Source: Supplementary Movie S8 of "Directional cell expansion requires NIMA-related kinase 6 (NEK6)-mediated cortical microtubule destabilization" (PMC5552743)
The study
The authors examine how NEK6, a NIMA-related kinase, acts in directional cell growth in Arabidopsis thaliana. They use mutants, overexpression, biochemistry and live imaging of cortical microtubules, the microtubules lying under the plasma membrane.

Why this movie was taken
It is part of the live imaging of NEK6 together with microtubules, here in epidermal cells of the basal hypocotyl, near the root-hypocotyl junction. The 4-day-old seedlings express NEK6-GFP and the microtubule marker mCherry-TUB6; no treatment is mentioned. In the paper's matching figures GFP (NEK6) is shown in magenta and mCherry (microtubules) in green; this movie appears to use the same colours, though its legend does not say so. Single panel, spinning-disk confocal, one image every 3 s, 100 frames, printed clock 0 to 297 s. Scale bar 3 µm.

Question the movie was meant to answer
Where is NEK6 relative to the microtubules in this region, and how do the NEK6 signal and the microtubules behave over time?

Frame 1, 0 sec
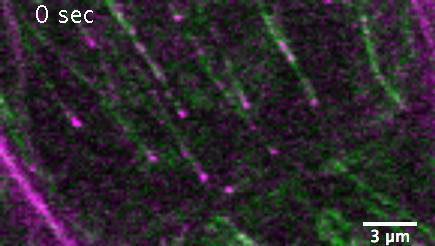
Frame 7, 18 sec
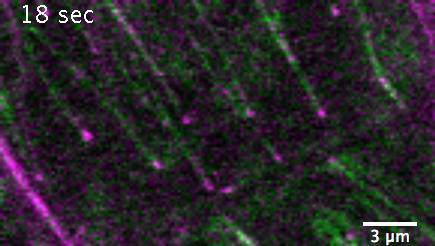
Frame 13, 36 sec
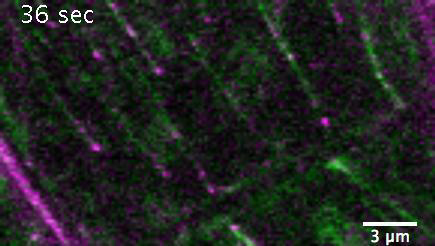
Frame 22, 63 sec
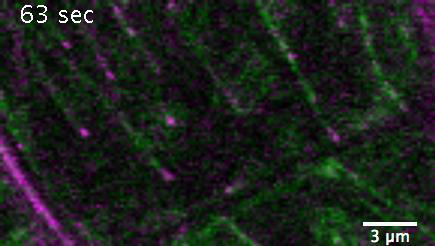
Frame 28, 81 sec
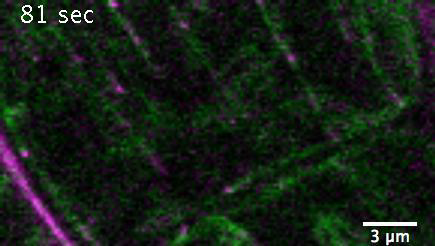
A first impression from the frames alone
Shrinking ends carry NEK6 mainly when it was already there during growth; an end that lost NEK6 while paused shrinks bare. Seen: puncta that run backward between 18 and 87 s were on the same tips while they advanced. The long microtubule's tip reaches the cell border with a bright punctum (63-66 s), stops, and its punctum fades over the following tens of seconds. When it shortens from about 138 to 162 s, no bright punctum gathers on the retreating end. Inference: NEK6 may be inherited from growth rather than recruited by the peeling end, which would separate loading from depolymerization and make end history matter. Bleaching and focus drift explain part of the fading, and one bare case is few.

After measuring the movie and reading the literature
NEK6 stays put when microtubule ends start shrinking
In one cell at the base of an Arabidopsis seedling stem, NEK6 dots stayed on microtubule ends that switched from growing to shrinking (7 of 7 measured switches), while one end whose dot had faded at the cell edge shrank with almost no NEK6; a single case cannot show that past labelling decides.

The decisive test is missing: one end in one cell lost its NEK6 before shrinking, and none of the measured ends was unlabelled throughout growth. Whether NEK6 on a shrinking end must be inherited cannot be told from this movie.

What is seen is clear. NEK6 dots ride ends outwards and stay on as they turn back. In 7 of 7 measured switches on five lines, the bleach-corrected dot during retreat (46-87 units) stood well above the noise floor (10-19) and was usually close to its value before. Two of the seven are sampled over only two or three frames, and lines were chosen because their dots were bright. The paper's Fig. S3 already shows one such dot kept through growth, shrinkage and regrowth, as an exceptional feature of this region.

The long microtubule behaves as the first reader said, with one exception. At rest near the border its dot fell from 75 to 27 units, floor 11-15, while the microtubule tip stayed visible and another dot on it did not fade in parallel. It then shortened about 4.4 um in about 36 s. At its end, NEK6 in the first ten frames was no more than noise or lattice signal; only the last two frames reached 50 and 56. A path search found more signal than in 32 control paths (shuffle p = 0.015), but that search was made after seeing the data, the average equals the lattice signal of earlier frames, and weaker pairs of spots occur on this line before the retreat. I therefore withdraw my first statement that the end was not bare. The late dot may be reloading or a lattice speckle near a static dot.

As a general rule inheritance fails: in the paper's other cells about 0% of 77 growing ends and about 92% of 108 shrinking ends carry NEK6 (Fig. 5j), so there NEK6 must, by inference, arrive at or after the switch. In this basal cell inheritance, slow reloading and chance remain open. Movies S6, S7 and S9 did not give a usable per-end test.

Loss on resting is not general either: another dot at the cell edge stayed at 48-92 units all movie. The nearest result outside the source that I opened is loss of the Tea2 complex at cell ends in fission yeast. What is left as new is small: one end that dimmed at rest and then shrank almost bare. Cause and mechanism are untested. Many basal ends, scored before and after the switch, would settle it.

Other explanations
1) Inheritance in basal cells: an end carries NEK6 in shrinkage only if it had it at the switch. For: 7 of 7 labelled retreats were labelled before, and the one depleted end stayed at lattice level for 10 of 12 frames. Against: n=1 depleted end; it still had about 29 units (floor 14) at the switch; its last two frames reach 50-56. About 20% for basal cells, below 5% as a general rule given Fig. 5j. 
2) Slow or chance reloading of depleted ends. For: bare first, brighter at frames 56-57. Against: n=1, post hoc. About 20%; it is one form of the best explanation. 
3) Lattice speckle: the frame 56-57 signal is NEK6 lying on the microtubule near the static dot. For: retreat mean 24 equals the earlier lattice 20-24; at lower thresholds (4.5-5 sd) consecutive spot pairs are present on L1 before retreat (5 and 4 of 26 frames). Against: at 5.5 sd and above the only pair in the tested L1 windows is at 56-57, with 0 in 286 non-independent parallel windows. About 45%. It would leave L1 effectively bare. 
4) Bleaching or focus explains the fade. Against: static punctum and mCherry tip persist; correction leaves 75 -> 27. Under 10% for the fade. Focus or low signal could still hide dim NEK6 in single retreat frames.

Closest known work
Nearest: PMC5552743 (source; passages and figures opened). Same: basal ends carry NEK6 in growth and shrinkage, with a kymograph of one punctum kept through both. Left as new: the numbers for 7 switches, and one end fading at rest and then shrinking almost bare. 
PMC6216294 (passages opened): in fission yeast the Tea2 complex rides growing ends and is displaced at cell ends around catastrophe. Same: loss from an end dwelling at the cell end. Differs: a stabilising kinesin complex displaced by kinesin-8. 
PMC12082346 (abstract passage opened): yeast Stu2 tracks growing and shrinking ends; different protein, no end-history test seen. 
PMC13714603 (keyword passages only): later Arabidopsis NEK paper; only a reference-list hit, no end tracking found. 
PMC7606470 (not opened; abstract): ARK1 comets on growing ends; the source names ARK1 as a NEK6 partner.

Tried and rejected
Changed since the first version: I had rejected "bare". With a noise floor and the same measure used for other ends, L1 is at lattice level in frames 46-55, so the observation stands except for frames 56-57, and the interpretation moves from not supported to cannot tell. 
Drift: at most 0.3 px in sampled frames. Dim frames near 94-95 are outside the events. Bleaching as sole cause of fading: rejected. 
Not independent: the 286 parallel windows come from 13 lines over 22 frames, and the path search and pair threshold were chosen after seeing the data. 
Speed and NEK6: L1 about 7 um/min lies within the labelled, well-sampled retreats (6.8-17.1), so no effect can be claimed. 
Per-end tests in S6 and S7 failed: switches were not resolvable, and one S6 track (f, frames 25-33) might even be NEK6 on an advancing end, not resolved. 
Selection: lines were chosen by eye from projections, favouring bright puncta, so 7 of 7 may overstate retention.

